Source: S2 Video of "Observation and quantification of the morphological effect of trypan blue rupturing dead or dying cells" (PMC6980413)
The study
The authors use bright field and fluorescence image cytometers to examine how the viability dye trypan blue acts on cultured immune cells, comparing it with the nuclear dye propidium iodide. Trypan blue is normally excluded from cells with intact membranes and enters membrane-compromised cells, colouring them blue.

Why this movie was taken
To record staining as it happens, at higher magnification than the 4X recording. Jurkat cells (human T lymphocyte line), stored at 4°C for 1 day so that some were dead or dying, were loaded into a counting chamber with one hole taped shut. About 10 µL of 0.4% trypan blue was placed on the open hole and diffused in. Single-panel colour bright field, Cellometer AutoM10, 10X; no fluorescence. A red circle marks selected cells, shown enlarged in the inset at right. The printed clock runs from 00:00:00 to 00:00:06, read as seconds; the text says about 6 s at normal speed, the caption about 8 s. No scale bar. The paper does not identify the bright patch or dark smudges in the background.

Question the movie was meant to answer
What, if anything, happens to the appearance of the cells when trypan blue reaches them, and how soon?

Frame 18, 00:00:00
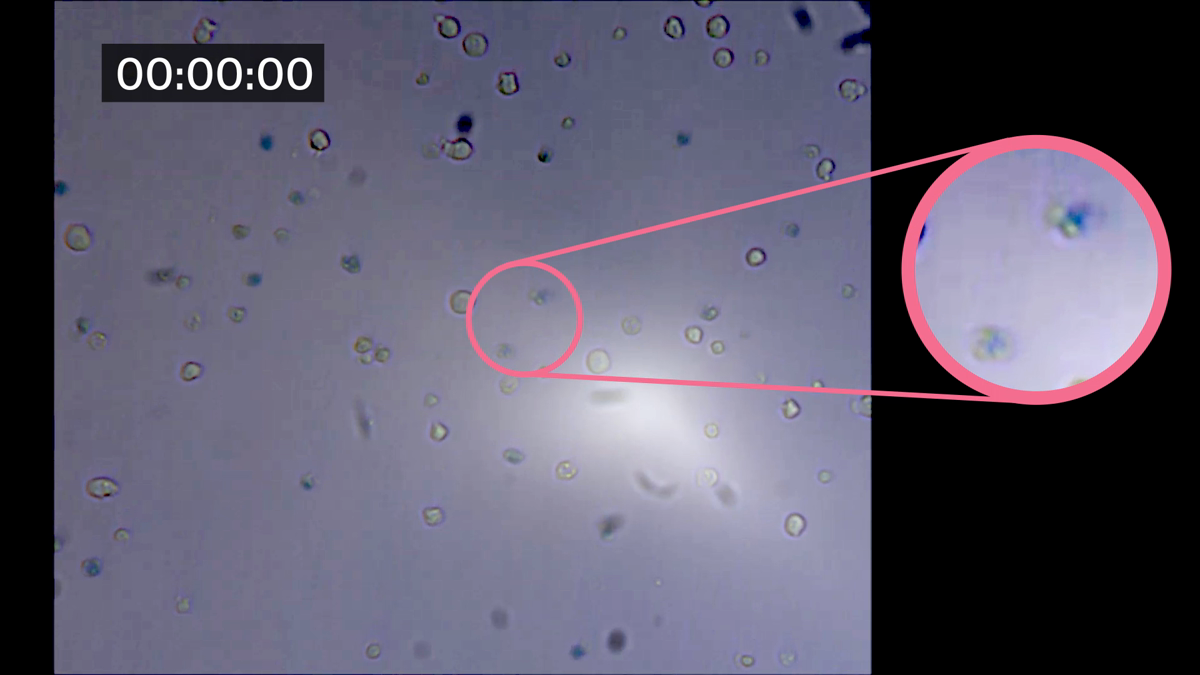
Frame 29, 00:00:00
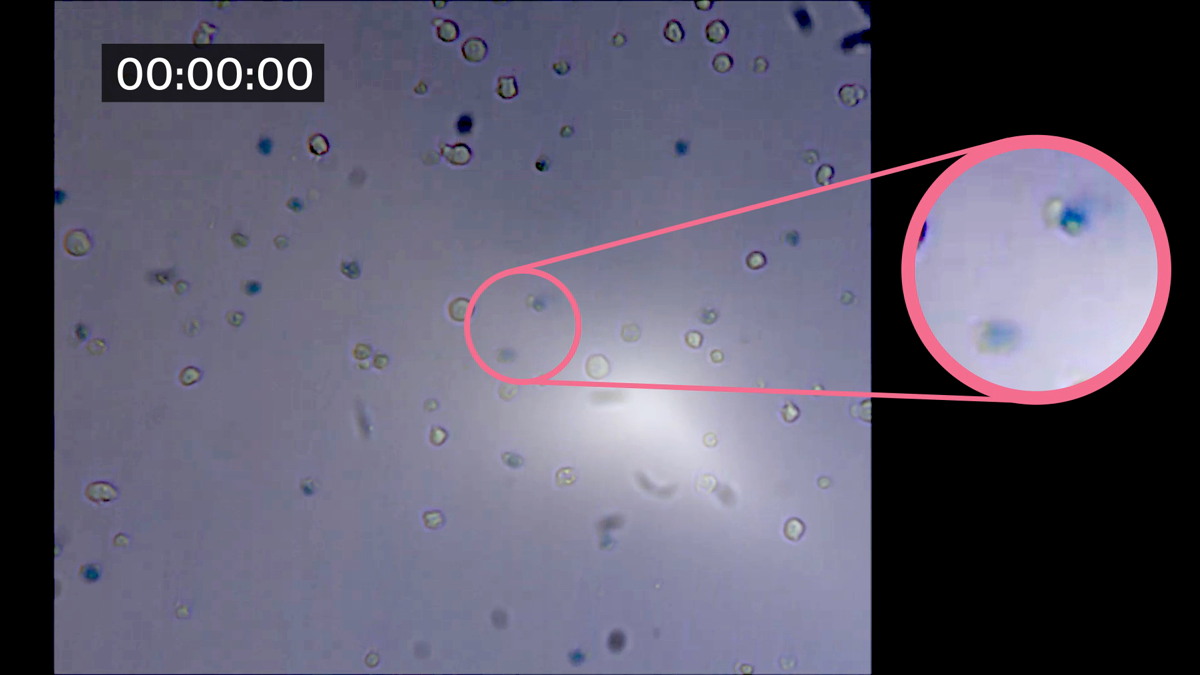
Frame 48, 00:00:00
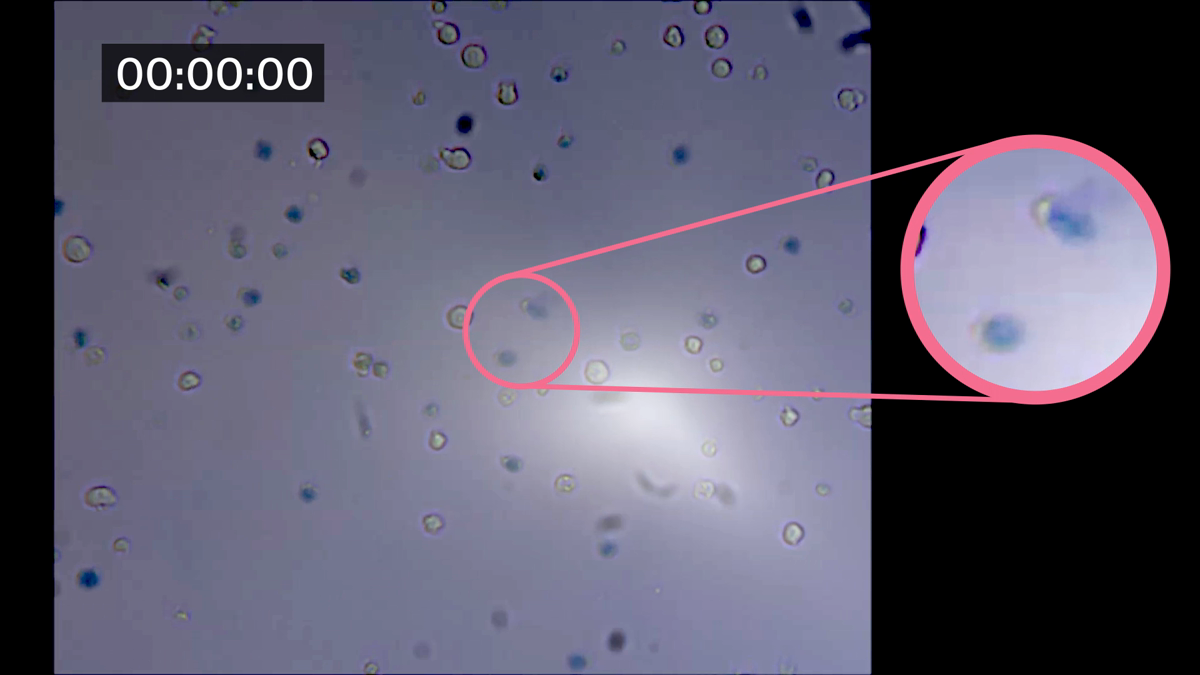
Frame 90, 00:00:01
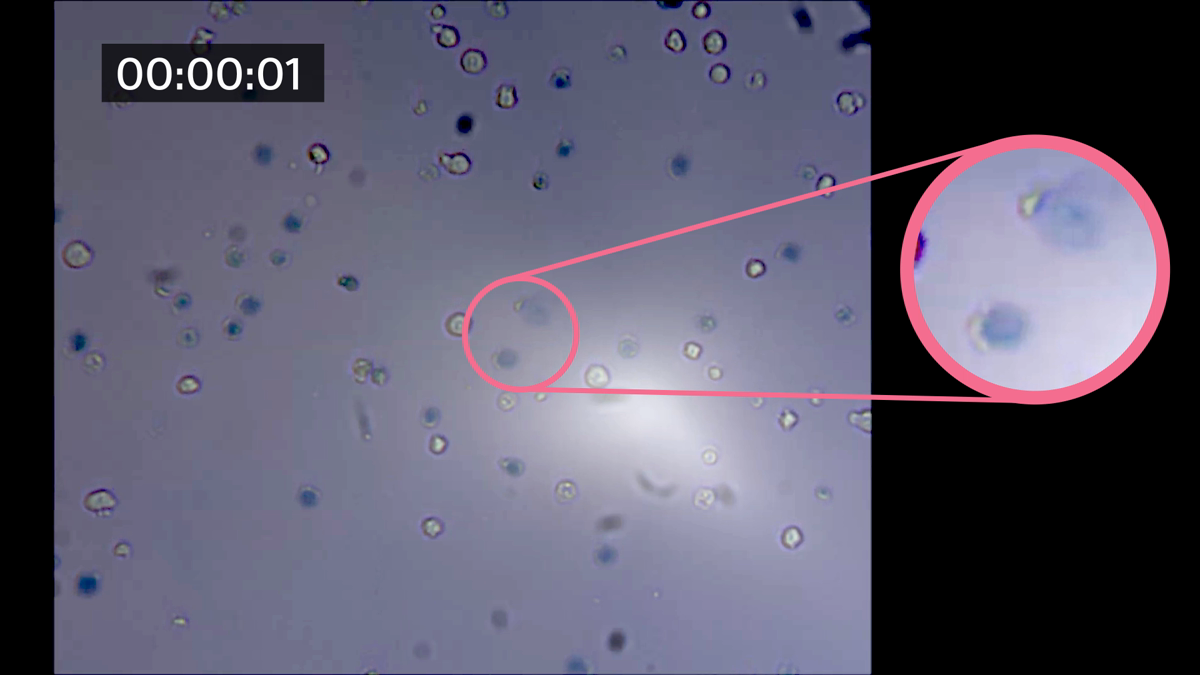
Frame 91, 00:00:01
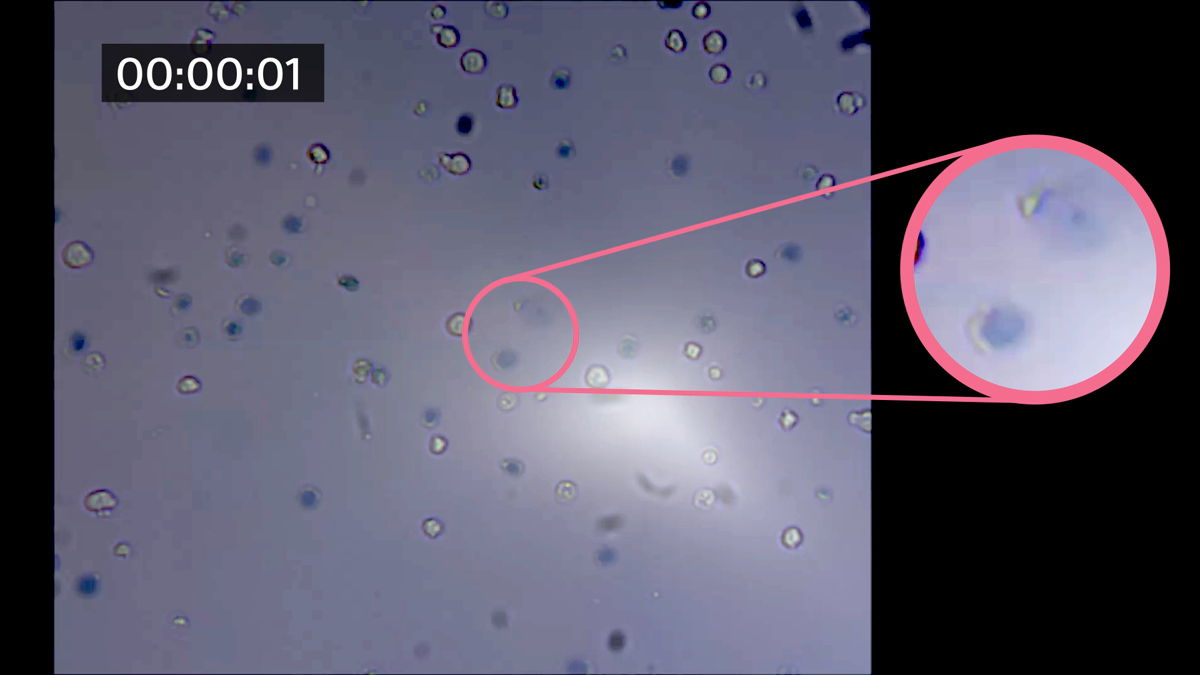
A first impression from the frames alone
Each cell expands on a clock set by its own staining, not by recording time. Frames: the lower selected cell fills at about half a second and is broad by about 1.5 s. A small body to the right stains within the first half second and is softer and broader by about 1.5 s. Another body farther along is a mottled ring at about 1 s, compact and dark at 2 to 3 s, and broad and pale only by about 4 s. Inference: swelling trails each cell's own uptake by roughly one to two seconds, so a field-wide focus or flow change cannot explain it. The delay fits a trigger inside the cell, such as dye binding loosening a protein or chromatin network, or water and ions entering through the same leak. The lag is an estimate by eye from a few cells.

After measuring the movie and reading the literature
Dying cells swell as they take up dye
In one movie of dying T cells, 18 tracked leaky cells each darkened with trypan blue and then spread about a second later at their own moment, but a slower movie suggests the delay stretches with slow dye arrival, so a fixed clock inside the cell is not shown.

Missing tests first: no salt-matched inert dye, no varied dye dose, and no outline measurement in the slow movie. What triggers the expansion is therefore untested.

When trypan blue reaches Jurkat cells that have been dying in the cold, leaky ones turn blue and many spread into large pale bodies. The first reader proposed that each spreads one to two seconds after its own staining, because of a trigger inside the cell.

The staggering is real in this movie. Cells go from unstained to compact and dark to broad and pale at different moments. In all six close pairs, the earlier stainer expanded earlier. Outlines of 10 of 13 stained cells grew more than any unstained outline; three did not. Unstained cells with good contrast did not blur. Two stained bodies never expanded. A field-wide focus or flow change does not explain this.

The exact times need care. The file is refreshed every 60 frames and cell colour jumps there; the apparent common broadening at 1.5 s coincides with one such frame. Brightness, measured on every frame, lessens but does not remove this. Across 18 cells staining and expansion times correlated (rho 0.83). Much of that is built in, since expansion was sought only after staining (null mean 0.49), but the excess is unlikely by chance (p=0.0035). Median lag is 1.25 s, range 0.6 to 3 s. Expansion began before peak darkness in 16 of 18 cells, so it overlaps with uptake.

The slower movie, S3, speaks against a fixed clock without settling it. In six clean tracks the stain-to-area lag was 172 to 240 s. But stained area also rises when dye merely fills a mottled cell: three of five heat-killed cells in S6 showed similar lags of 115 to 263 s with outlines that looked steady. S3's long lag may thus be partly filling, and it is a different preparation.

The best reading is that expansion follows each cell's accumulating dye, paced by delivery and leakiness, at about 60%. Dye binding, water entry and salt differences cannot be separated here.

The paper already describes the expansion, says cells ruptured at different times, suggests dye diffusion as the reason, and proposes dye binding followed by water entry; S3 Fig displays the sequence. Osmotic swelling of leaky cells is known elsewhere. What is left is a per-cell order and lag in 18 cells of one movie: a modest quantitative addition.

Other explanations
1. Fixed delay per cell (reader's 'clock'): S2 slope 1.04 fits; S3 lags of minutes speak against it, but that test is weakened by the S6 filling result. About 12%.
2. Progressive filling of a body already that large: seen in 3 of 5 S6 cells and may explain much of the S3 lag. In S2, 10 of 13 stained outlines grew more than any unstained one, so not the main cause there. About 13%.
3. Compression: makes the exact 1.5/2.5/3.5 s steps; order remains in luma and in frames seconds apart. About 4%.
4. Focus or cells changing height: five good-contrast unstained cells did not blur, but individual movement of dead cells is not excluded. About 6%.
5. Dye reaching cells at different times or depths: must contribute to staining times; cannot alone give later spreading. About 5%.
Dye as trigger versus inflowing medium of different salt is not separable; the propidium iodide movie is not salt-matched.

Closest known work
PMC6980413 (source, opened): nearest. Same cells, same expansion, differing rupture times ascribed to dye diffusion. Left as new: only the per-cell ordering and lag in 18 cells of S2.
PMC3720895 (passages opened): leaky U937 cells swell by colloid-osmotic water entry, blocked by sucrose; electric pulses, no trypan blue trigger.
PMC8769294 (passages opened): trypan blue per Jurkat cell by absorbance; says staining is dynamic and may affect volume; no expansion timing in passages read.
PMC6345847 (abstract only): paired event times in single dying cells, different events.
PMC3167804 (abstract only): trypan blue enters through toxin pores.
The authors' earlier morphology paper (their ref 13) did not appear in searches and was not read.

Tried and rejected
Colour-based area timing in S2: locked to keyframes. First detection run gave no output, redone. Peak absorbance as dose: red channel bottoms out in dark cells. Fall of integrated absorbance after expansion: clipping and colour refresh prevent reading it as dye loss. Cell 19 dropped. Unstained tracks Lw (lost) and La (landed on stained cell 51) not used. S6 rows for unstained or ring-crossed cells not used. The first draft's S3 count of eight bodies was narrowed to six because bodies 0 and 1 were confused with neighbours.

